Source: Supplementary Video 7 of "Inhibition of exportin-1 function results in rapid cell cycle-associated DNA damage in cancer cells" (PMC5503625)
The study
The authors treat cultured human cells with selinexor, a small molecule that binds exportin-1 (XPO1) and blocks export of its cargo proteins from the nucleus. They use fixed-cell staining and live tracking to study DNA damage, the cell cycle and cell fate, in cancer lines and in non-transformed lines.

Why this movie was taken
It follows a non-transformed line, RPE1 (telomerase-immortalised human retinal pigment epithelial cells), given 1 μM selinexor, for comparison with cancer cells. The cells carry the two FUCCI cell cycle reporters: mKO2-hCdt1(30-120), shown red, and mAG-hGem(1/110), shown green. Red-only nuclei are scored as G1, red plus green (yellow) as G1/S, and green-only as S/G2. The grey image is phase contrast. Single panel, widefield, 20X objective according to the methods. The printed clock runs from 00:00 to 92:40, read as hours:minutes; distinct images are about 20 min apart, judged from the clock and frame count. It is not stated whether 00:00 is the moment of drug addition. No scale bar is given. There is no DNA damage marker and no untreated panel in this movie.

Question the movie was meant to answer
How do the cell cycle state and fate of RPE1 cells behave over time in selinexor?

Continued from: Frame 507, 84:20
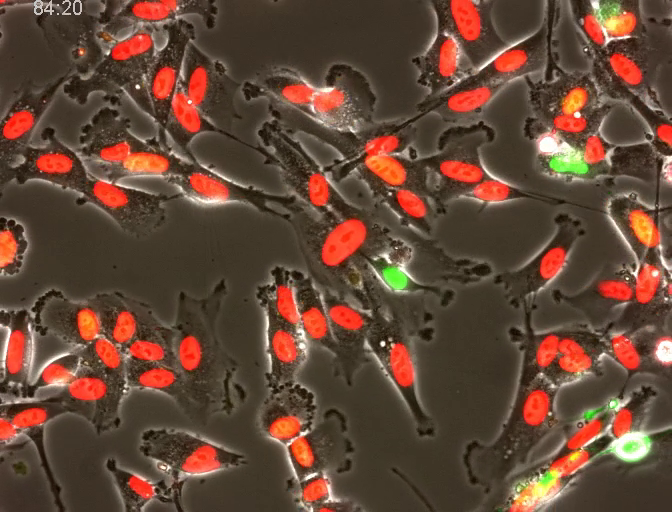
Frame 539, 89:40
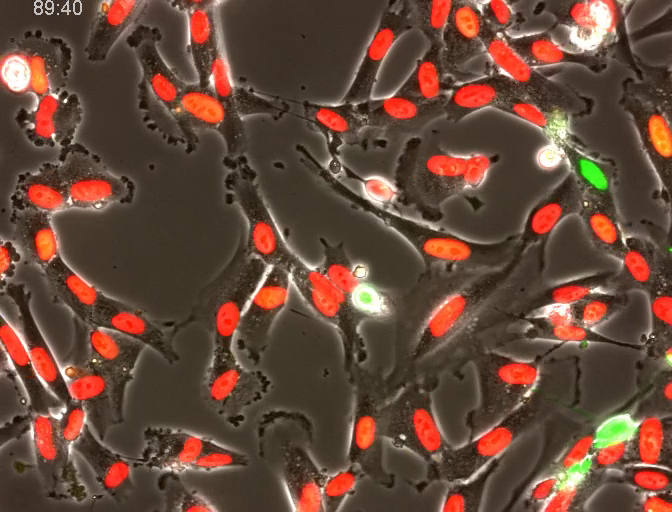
The G1-like RPE1 arrest holds, with no Cdt1-positive cell clearly becoming geminin-only. The lower-right geminin-positive cell shows that rounding in stalled S/G2 can be reversible: still round at 86:10, it respreads by 87:00–87:50 without daughters. The lower-centre cell goes the other way, shortening from about 87:00 and round and phase-bright by 87:50, before the broad central cell's nucleus moves away from it. It keeps geminin and has rounded before without dividing, so its fate stays open.

The right-hand cell looks partly yellow at 85:10–87:50 because a Cdt1-positive neighbour overlaps it; it emerges geminin-only by 88:50, leaving the dead remnant behind, so its S/G2 arrest persists.

The broad central cell moves its large nucleus into its lamella, so it remains motile despite its senescence-like shape. Some G1-like cells contract: one at upper right is round by 85:10 and vesiculated from about 86:50, probably dying, and a spindle-shaped one has rounded by 89:40, its fate open.

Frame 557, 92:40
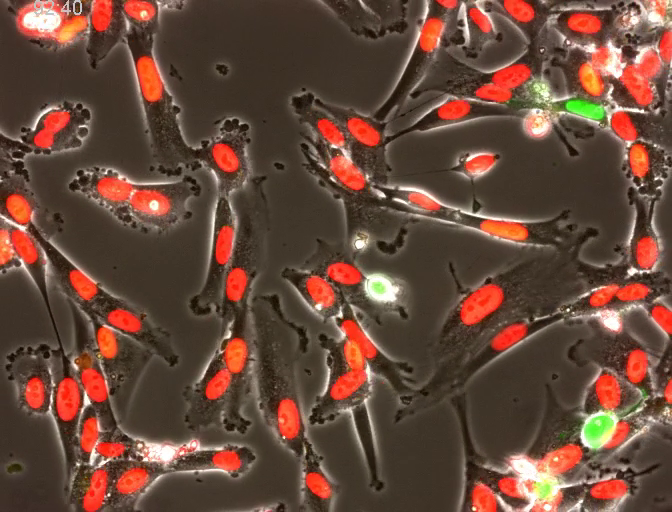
The RPE1 population ends the movie in a durable, still motile G1-like arrest: Cdt1-positive cells dominate and none clearly becomes geminin-only, while death is a scattered, minority outcome. Below the left group, one Cdt1-positive cell turns phase-bright by 90:00, then breaks into vesicles strung along a neighbour by 92:10, suggesting apoptosis-like death, though no caspase is measured. At lower right, another cell turns phase-bright and rounds by 90:30–91:10 within the vesiculated, double-positive debris already lying there; it is probably dying too, and the overlap hides its own cell cycle state.

The spindle-shaped cell that had rounded flattens from about 91:10 and is spread by 92:40, so its contraction was reversible.

The right-hand geminin-positive cell looks partly yellow only while a neighbour overlaps it, then emerges geminin-only and rod-shaped, supporting lasting S/G2 arrest. The lower-centre cell stays round with geminin and its lower-right counterpart contracts again; neither visibly divides. XPO1 inhibition plausibly sustains both blocks through p53-p21, but without an untreated panel this stays inference.

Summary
RPE1 cells show cell cycle position through opposing degradation: Cdt1 reporter accumulates in G1 and is destroyed in S phase, while geminin reporter accumulates from S phase until APC/C destroys it. At 00:00 the population is mixed. Divisions are frequent between 05:30 and 09:20, with geminin lost as pairs form, and the last pair appears at about 19:50. From about 15:30, several flat, single geminin-positive nuclei regained Cdt1 and lost geminin without visible division, consistent with APC/C-Cdh1 activation in G2. At least one cell probably still entered S phase around 23:20–35:00. By 46:40 Cdt1-positive nuclei made up nearly 90% of the nuclei counted and were about 1.7 times their starting area; they dominated to 92:40 without clear S-phase entry. Most of their cells stayed alive, migrating and repeatedly rounding and respreading as the monolayer opened. A few cells stayed geminin-positive without dividing; others probably died, including one that slowly regained Cdt1 and collapsed at about 70:40. Late deaths among Cdt1-positive cells were scattered. Nuclear retention of p53, with p21 induction, plausibly drives the arrest, but neither was measured.

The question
Partly. In selinexor, RPE1 cells mostly collect in a Cdt1-positive, G1-like state and survive. The shift is clear between 00:00 (mixed) and 46:40 (mostly Cdt1), and it persists at 64:40, 78:20 and 92:40. Some cells reach it apparently without mitosis (15:30–35:00 and 37–50 h), so red-only need not mean ordinary G1 with unreplicated DNA. A minority remain geminin-positive, and death is limited; in HT1080 cancer cells tracked in selinexor, 37% died from interphase (PMC4585873). Without an untreated panel or a stated drug-addition time, the movie cannot attribute the arrest to selinexor or exclude density, ageing medium or imaging stress. Field drift prevents reliable counts of fates, and reversibility after washout is untested.

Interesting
1. Geminin-positive nuclei regain Cdt1 while single (crossing near 20:20–21:20 in two), and Cdt1-positive nuclei enlarge, suggesting G2 exit and G1-like cells with replicated DNA that keep growing. Fairly confident of the order; lineages are provisional, and flattening could add to nuclear area. In DNA-damaged RPE cells, G2 exit follows nuclear trapping of cyclin B1 (PMC5418196), which blocked export might mimic. Track cyclin B1 and chromatin, measure DNA content, and repeat in p53- or p21-null RPE1 cells.

2. A few geminin-positive cells persist for many hours without dividing, rounding and recovering: the lower-centre cell is round for hours yet attached again at 80:50–81:20, and the lower-right cell respreads at 87:00–87:50. This suggests durable, survivable S/G2 arrest. Reporter also extends through the lower-right cell body from 64:40, but the signal saturates, so a leaky envelope is unproven. Test with EdU, a nuclear-import reporter and unsaturated imaging.

3. Arrested cells separate, ruffle and reversibly round (63:30–64:00, 78:50–79:50), so rounding and gaps overstate death. XPO1 inhibition may alter adhesion or contractility. Confident of reversibility, unsure of the drug's role. Compare vehicle and an XPO1 C528S mutant, staining junctions and focal adhesions, with a death dye.

